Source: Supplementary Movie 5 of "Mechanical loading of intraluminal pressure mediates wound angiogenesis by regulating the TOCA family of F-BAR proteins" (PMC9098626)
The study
The authors injure blood vessels in living zebrafish, film what follows, and ask how blood flow and its mechanical forces affect the endothelial cells that line the vessels.

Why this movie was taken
It is part of the basic description of vessel injury in larvae. An intersegmental vessel in the trunk of an anaesthetised Tg(fli1a:EGFP) larva, about 3 days old, was cut in its middle with a laser, which usually removes one endothelial cell. Endothelial cells carry EGFP, shown here in white. Movies 5 and 6 cover arterial and venous vessels; by order this should be the arterial one, but its own caption does not say. Single panel, confocal z-projections, side view with anterior to the left. Frames were taken every 15-20 min; the printed clock (h:min:s) runs from 0:09 to 10:45. The scale bar is probably 50 µm, as in the matching figure. The frames do not label the blood flow direction.

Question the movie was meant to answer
What do the two cut ends of the vessel, one upstream and one downstream in the blood flow, do over the hours after the cut?

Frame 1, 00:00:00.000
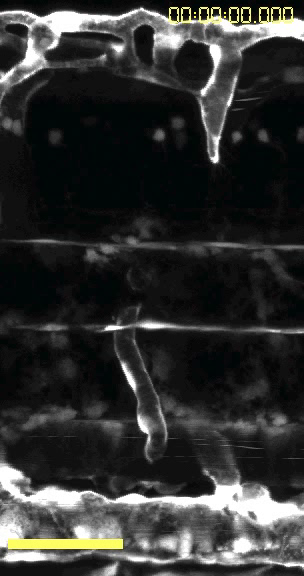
A zebrafish larva's trunk circulation is laid out here from the side, with fli1a-driven EGFP marking the endothelium. Intersegmental vessels connect the large axial vessels below with the dorsal longitudinal anastomotic vessel above. In an artery, blood enters from the dorsal aorta and climbs dorsally; in a vein, it drains ventrally. Endothelial cells sense both shear from flow and outward pressure on their wall. Cutting one vessel makes these differ: the upstream stump becomes a dead end still facing pressure, while the downstream stump loses its direct inflow. The experiment asks whether that changes how each end repairs.

At the start, the vessel is interrupted across the mid-trunk by roughly 70 µm, assuming a 50 µm scale bar. The dorsal stump is still joined to the anastomotic vessel, wide at its base and tapering to a bright, apparently pinched tip. The ventral stump keeps two walls around a dim interior, so it is still tubular, but its upper end is faint and ragged. A weak ring just beyond is probably remains of the ablated cell. The ventral stump's base ends over the dim dorsal aorta, where passing blood cells leave brief streaks, and shows no link to the brighter cardinal vein below. The vessel is therefore very probably arterial and the ventral stump upstream, though EGFP alone cannot show whether blood enters either end.

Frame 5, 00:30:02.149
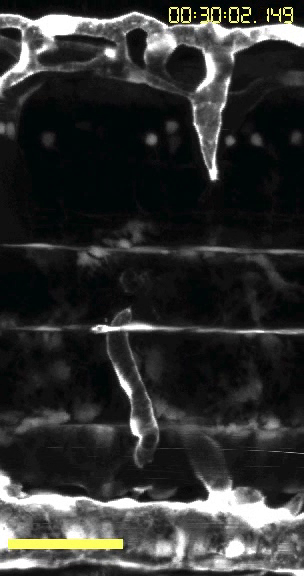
Both cut ends seem to be sealing within the first half hour, but only the dorsal end is lengthening. Endothelial cells at the dorsal stump push their tip ventrally by about 5 µm beyond the slight drift of the whole larva, mostly in the first 15 minutes. The blunt, pinched end becomes a smooth cone with a bright point. Cells here are probably stretching and crawling forward with actin-driven protrusion; passive relaxation after the cut could also contribute, and no clear filopodia are resolved.

The ventral stump draws its ragged end into a closed, pointed outline but gains essentially no length, and its two walls, about 10 µm apart, still enclose a dim lumen. As the probable upstream end, it may be kept inflated by aortic pressure that also hinders advance, though half an hour is too short to separate that from slower recovery. The ring of probable debris persists faintly in the gap.

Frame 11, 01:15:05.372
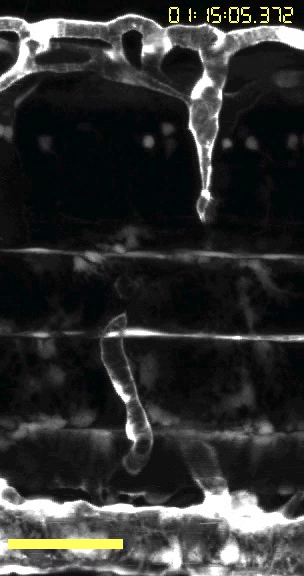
The dorsal end is now clearly migrating toward the gap while the ventral end holds still. Its tip hardly advances until 45 minutes, then gains roughly 15 µm beyond drift in the next half hour. The acceleration after a pause argues against passive recoil and for active crawling, probably actin-driven. The stump thins into a narrow neck with a small, dim-centred swelling at its tip, which could be a flattened leading edge or a local fluid pocket. Behind it, a bright thickening, probably an endothelial cell body, shifts ventrally, suggesting cells follow the tip rather than merely stretch.

The ventral stump's pointed end moves only with the larva. Its walls still enclose a dim lumen, although a mid-stump waist narrows slightly below a bright wall cell body, so it is not uniformly distended. That cell body and a second one at the aortic end stay essentially in place, so cells as well as tip are not advancing here. The growing asymmetry fits pressure restraining migration at the probable upstream end, but pressure is not shown. About 50 µm of gap remains.

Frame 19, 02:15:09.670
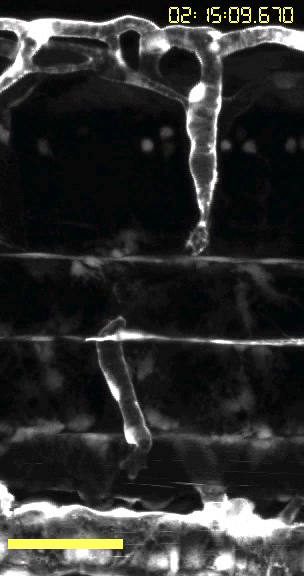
The dorsal stump opens its lumen first and lengthens second. For the first half hour its tip makes no headway while the narrow neck widens: the end balloons into a pear shape, then becomes a broad tube with a bright cap. This supports a fluid pocket as the earlier tip swelling. Fluid probably enters from the anastomotic vessel, so the dorsal end is not free of pressure, as the simple upstream/downstream picture might imply. The endothelium then pushes a thin process from the cap, which becomes a lobed, probably protrusive, leading edge about 12 µm further ventral after drift. The wider tube persists behind it. Advance pausing during ballooning fits distension opposing migration, but is only a correlation.

The ventral stump's upper end still gains nothing. Its mid-stump waist evens out, and its upper part keeps a steady width of about 10-11 µm, as expected if it stays filled from the aorta. Its lowest segment, which lies over the aorta, shrinks into a faint, ragged tail, so the opening itself is not resolved. The debris ring has nearly faded, and about 40 µm separates the tips.

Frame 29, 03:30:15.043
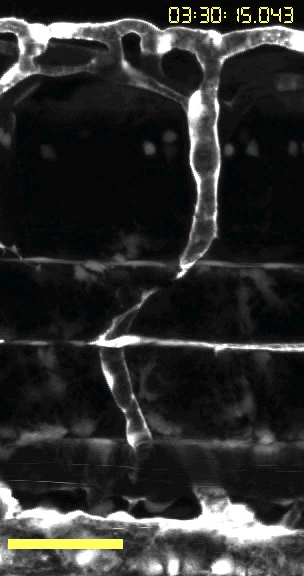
The ventral stump has now joined the repair, so its stillness was a delay rather than a fixed inability. From about 2:30 its endothelium extends a thin, pointed process obliquely toward the dorsal tip, gaining nearly 20 µm after drift, with the fastest advance between 2:45 and 3:15. This steering toward the partner suggests guided, protrusive crawling. Behind it, the upper of two bright wall cell bodies moves about 7 µm dorsally, so cells follow the tip here too; the lower one stays near the aortic end. The upper tube keeps its width and a tight waist forms just behind the departing cell body, so redistribution of cells explains the narrowing at least as well as relief of pressure.

The dorsal stump also gains about 12 µm. Its tip compartment inflates behind a tight neck, which disappears between 3:15 and 3:30 to leave a broad lumen nearly to the end. Advance alongside inflation weakens the idea that distension simply stops migration.

A faint thread spans the gap at 3:00, possibly filopodial contact. About 12 µm still separates the bright tips, and no continuous lumen joins them.

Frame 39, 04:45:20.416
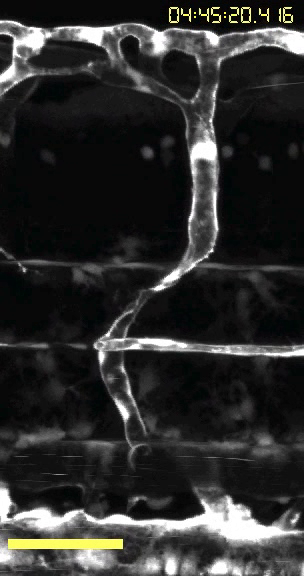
The two ends now meet, with the dorsal stump covering most of the remaining gap. Its tip stays put until about 4:00, then the endothelium extends a bright, tapered process roughly 12 µm toward the ventral tip. The ventral tip answers only with a thin, probably filopodial spike of about 5 µm at 3:45, and a fine thread bridges the tips at 4:15. They appear to touch by about 4:30. This is probably the start of anastomosis, when new cell junctions form, but a projection cannot prove attachment, and no continuous lumen crosses the join.

Cells move toward the join from both sides. A bright endothelial cell body leaves the dorsal side wall near the branch point, rounds up, and moves nearly 20 µm ventrally to lie across the tube, where it may obstruct the lumen. Rounding could precede division, but no daughters appear. In the ventral stump, the upper wall cell body climbs about 10 µm to the horizontal vessel, and the lower one leaves the aortic end after 4:00 and climbs about 13 µm.

The ventral process becomes visibly two-walled, suggesting lumen opening. From about 4:15 brief flashes like those in the aorta appear between the stump's walls, probably blood cells moving inside, so this dead end seems open to the aorta. The endothelial strand along the horizontal myoseptum, ending at this crossing, thickens and becomes two-walled.

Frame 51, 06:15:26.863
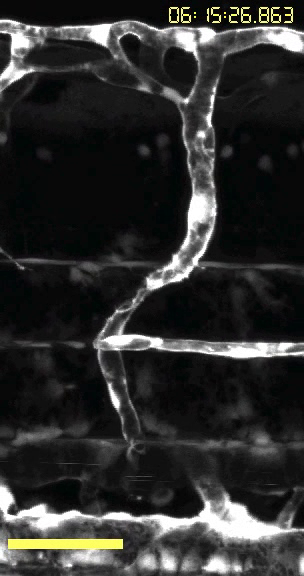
The dorsal stump now sends a cell and a wider tube toward the join instead of growing longer. The bright endothelial cell body moves about 25 µm ventrally, roughly half of it between 5:45 and 6:00. It trails strands dorsally and remains single, which favours migration over division. Ahead of it, the tapered contact process swells into pockets and narrows again; by 5:45-6:00 a broad, dim-centred tube reaches almost to the join. Fluid from the dorsal side and added cell material could both widen it. Strands and bright patches inside mean the lumen may still be partitioned.

The tips stay together for the whole interval, supporting stable attachment, but the join is still a tight neck without a proven continuous lumen. In the ventral stump, bright flashes at 5:30 and a rounded body at 5:45 lie between the walls, probably blood cells, so the stump is receiving blood from the aorta although nothing shows flow through the join. Its upper width dips from nearly 11 to about 9 µm at 6:15, so filling is not constant. The lower wall cell body climbs only about 4 µm more. The upper one disappears behind the horizontal vessel, and bright material emerges at the base of the ventral process at 5:45-6:00, probably the same cell continuing toward the join. A cell in the horizontal vessel moves about 10 µm toward its blind end at this crossing; whether the two connect is unclear.

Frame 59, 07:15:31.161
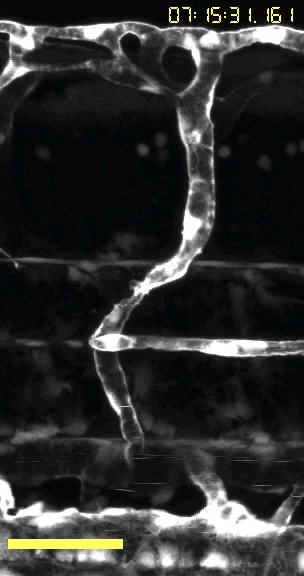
The repair is shifting from contact to widening and rearranging the tube, and the dorsal lumen begins to clear past the cell that was blocking it. That endothelial cell body moves another 8 µm or so ventrally, slower than before, while flattening from across the tube onto one wall, so a dim channel opens beside it. It remains single, further favouring migration. Thin cross-strands persist, so the lumen may still be partitioned. A second, dimmer thickening, probably another endothelial cell body, is now visible on the wall just below the branch point.

At the join, the bright dorsal end tapers and slides about 7 µm onto the ventral process, with small ruffles at the neck by 7:15. Cells are probably overlapping and remodelling junctions. A diffuse bright patch appears at the base of the ventral process by 6:45 and climbs along it, probably the cell body that came up the ventral stump. No continuous lumen crosses the neck.

The ventral stump regains its earlier width of about 10 µm, and a rounded body caught mid-scan at 6:30 and later flashes show probable blood cells still moving in it. Refilling from the aorta would explain the recovery. Its lower wall cell body slips back about 3 µm toward the aorta.

In the horizontal vessel, the leading cell shortens against the crossing as the one behind follows by about 8 µm, possibly preparing to join or use this vessel as a guide.

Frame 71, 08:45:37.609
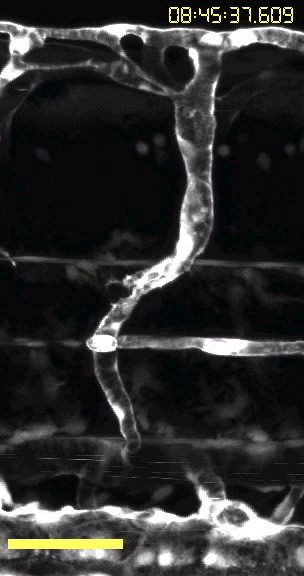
The tips stay joined, but the endothelium is still sorting out how to connect them, and the dorsal lumen is opening faster than the join. Near the branch point the dorsal tube widens from about 13 to 16 µm, and most of the thin cross-strands there clear, probably as fluid pushes in and cells rearrange. Further ventrally a curved membrane spans the tube at 8:30-8:45, closing off a compartment with bright granules, so partitions still form. The first bright cell body lengthens along one wall toward the join, leaving a dim channel beside it, and the second, dimmer one follows about 10 µm down the opposite end of the tube from the branch point. Cells are being supplied in sequence.

The join remains a narrow neck. The dorsal end beside it becomes riddled with small dim pockets, probably unfused lumen spaces or folds between overlapping cells. From 8:15 these cells also push out sideways: a small ring-shaped bulge appears, then forked, filopodia-like processes reach about 10-12 µm past the neck by 8:45. Exploratory behaviour despite contact suggests that anastomosis is not yet stabilised.

In the ventral process the diffuse bright patch climbs to near the neck, suggesting a cell arriving from this side too. At 8:00-8:15 a rounded bright body, probably a blood cell, sits in the stump's mouth at the aortic wall. At the crossing, the leading cell of the horizontal vessel becomes compact as its follower advances about 4 µm, but fusion is unproven.

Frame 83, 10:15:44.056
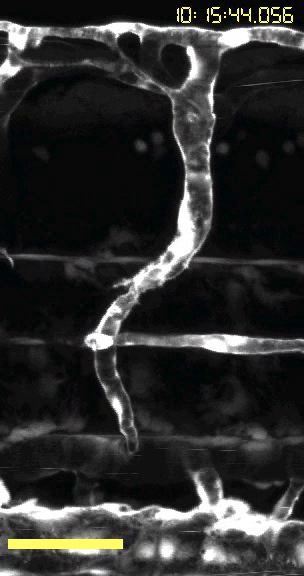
The two ends are opening lumen space on either side of the join faster than they open the join itself. The first dorsal cell body makes no net progress and stays stretched along one wall. Beside it, a dim channel bordered by the opposite wall becomes well defined from 9:30 and ends roughly 12 µm short of the neck. Behind it, the second, dimmer cell body moves about 16 µm down the dorsal tube and spreads across it, so recruitment from the branch-point region continues. On the other side, the bright patch in the ventral process stays just below the neck until about 9:45; by 10:00 the process has two walls around a dim core, but bright bands cross it again by 10:15. The patch was probably a cell body that flattened or moved on, rather than a wall across the lumen; the bands could be new overlaps between cells.

The neck stays narrow, and the pockets beside it rearrange without clearing. The forked side process retracts to a knob by 9:00-9:15, then short spikes reappear, so exploration is reduced but not over.

The ventral stump stays narrow and ends in a ring at the aortic wall, probably its mouth seen obliquely. Flashes between its walls at 9:30-9:45 indicate that blood cells still enter. At the crossing, the compact leading cell shrinks and becomes ragged, perhaps as it spreads; fusion remains unproven.

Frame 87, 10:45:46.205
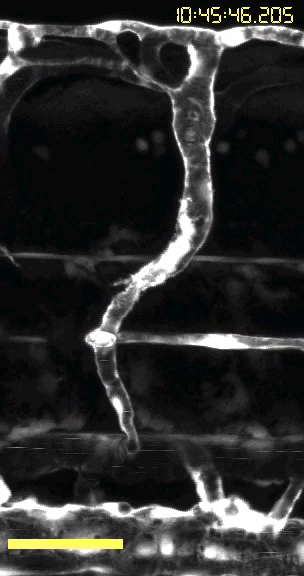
The first dorsal cell body moves again after its pause. Its main mass moves roughly 10 µm toward the join, its rear thins into a tail along the wall, and a fine strand, probably a retraction fibre, remains across the channel beside it. The second, dimmer cell body follows by about 6 µm. As the first arrives, the pockets next to the neck partly fill in. The tube above stays open, but its dim channel still ends short of the neck. The ventral process loses its bright bands by 10:30 and stays a two-walled tube up to the join, so they were transient. Short side spikes persist. A rounded body, probably a blood cell, sits in the ventral stump's mouth at the aorta at 10:30, so that end remains supplied.

The movie therefore ends with stable contact but no proven continuous lumen. The dorsal end covered most of the gap, roughly 55 µm against 20 µm ventrally. Because the ventral stump opens to the aorta, that very probably makes the readily extending end the downstream one and the lagging end the upstream, pressure-loaded one. However, the dorsal tube also advanced while inflated, and pressure was not measured here, so these frames cannot establish it as the cause.

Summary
An intersegmental vessel is an endothelial tube between the axial vessels and the dorsal anastomotic vessel. Cutting it leaves two stumps that must seal, migrate, meet and rebuild one lumen. Both ends closed within about 30 minutes across a gap of roughly 70 µm. The dorsal endothelium moved first, clearly from 0:45-1:15. It ballooned around 1:30-1:45, then advanced behind a protrusive tip with a wide lumen following. The ventral end gained nothing until about 2:30, then extended an oblique process toward its partner until about 3:15-3:30. A last dorsal extension after 4:00 brought the tips together by about 4:30, and contact held to the end.

Cells then moved toward the join from both sides. A bright endothelial cell body travelled down the dorsal stump from about 3:30, followed by a second after 7:15; two wall cells of the ventral stump climbed dorsally between about 2:15 and 5:00. Probable blood cells entered the ventral stump from about 4:15. At 10:45 the ends were joined, but no continuous lumen or restored through-flow was demonstrated.

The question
The movie shows clearly what each end did: the dorsal stump extended about 55 µm and covered most of the gap, while the ventral stump waited over two hours and added about 20 µm (compare 0:00, 2:15 and 4:45). They joined without a proven open lumen (8:45, 10:45).

Flow direction is not labelled, but the ventral stump ends at the dorsal aorta, recognisable by streaks from passing blood cells, shows no link to the cardinal vein, and later holds probable blood cells. The vessel is therefore very probably arterial: the downstream end elongated readily and the upstream end lagged. The companion movie fits: there the cut vessel joins the vein, and the ventral, downstream end covers most of the gap. The frames do not establish why: pressure was not measured, and the dorsal stump advanced while inflated. In this study's tracer movies, dye from the aorta fills such upstream stumps, consistent with a pressurised dead end.

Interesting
First, repair recruits cells along both stumps rather than only stretching the tips. One cell body moves at least 60 µm down the dorsal stump (3:30-10:45), rounded, then flattened, and a second follows about 30 µm from the branch point (7:15-10:45). In the ventral stump, the wall cells begin moving when, or after, its tip starts to extend. I am confident of the movements, less of the cells' origin. Photoconverting single cells and labelling nuclei would test this and exclude division.

Second, the dorsal stump balloons before extending, then advances with an open lumen. Filling may pause the tip, yet later accompany growth. The sequence is clear, the causation speculative. Imaging tracer and red cells faster, while slowing the heart, would test it.

Third, an endothelial, possibly lymphatic precursor, strand along the horizontal myoseptum already ends at the ventral stump at the start. From about 3:30 it thickens from a thin cord into a two-walled strand, and its leading cell rounds up at the crossing (6:15-8:45). In other work, lymphatic cells at this level need arterial intersegmental vessels to migrate onward (PMC9042226). Identity and contact are guesses. Lymphatic and arterial reporters, junction markers and uncut controls would test whether this is normal development or injury-related.

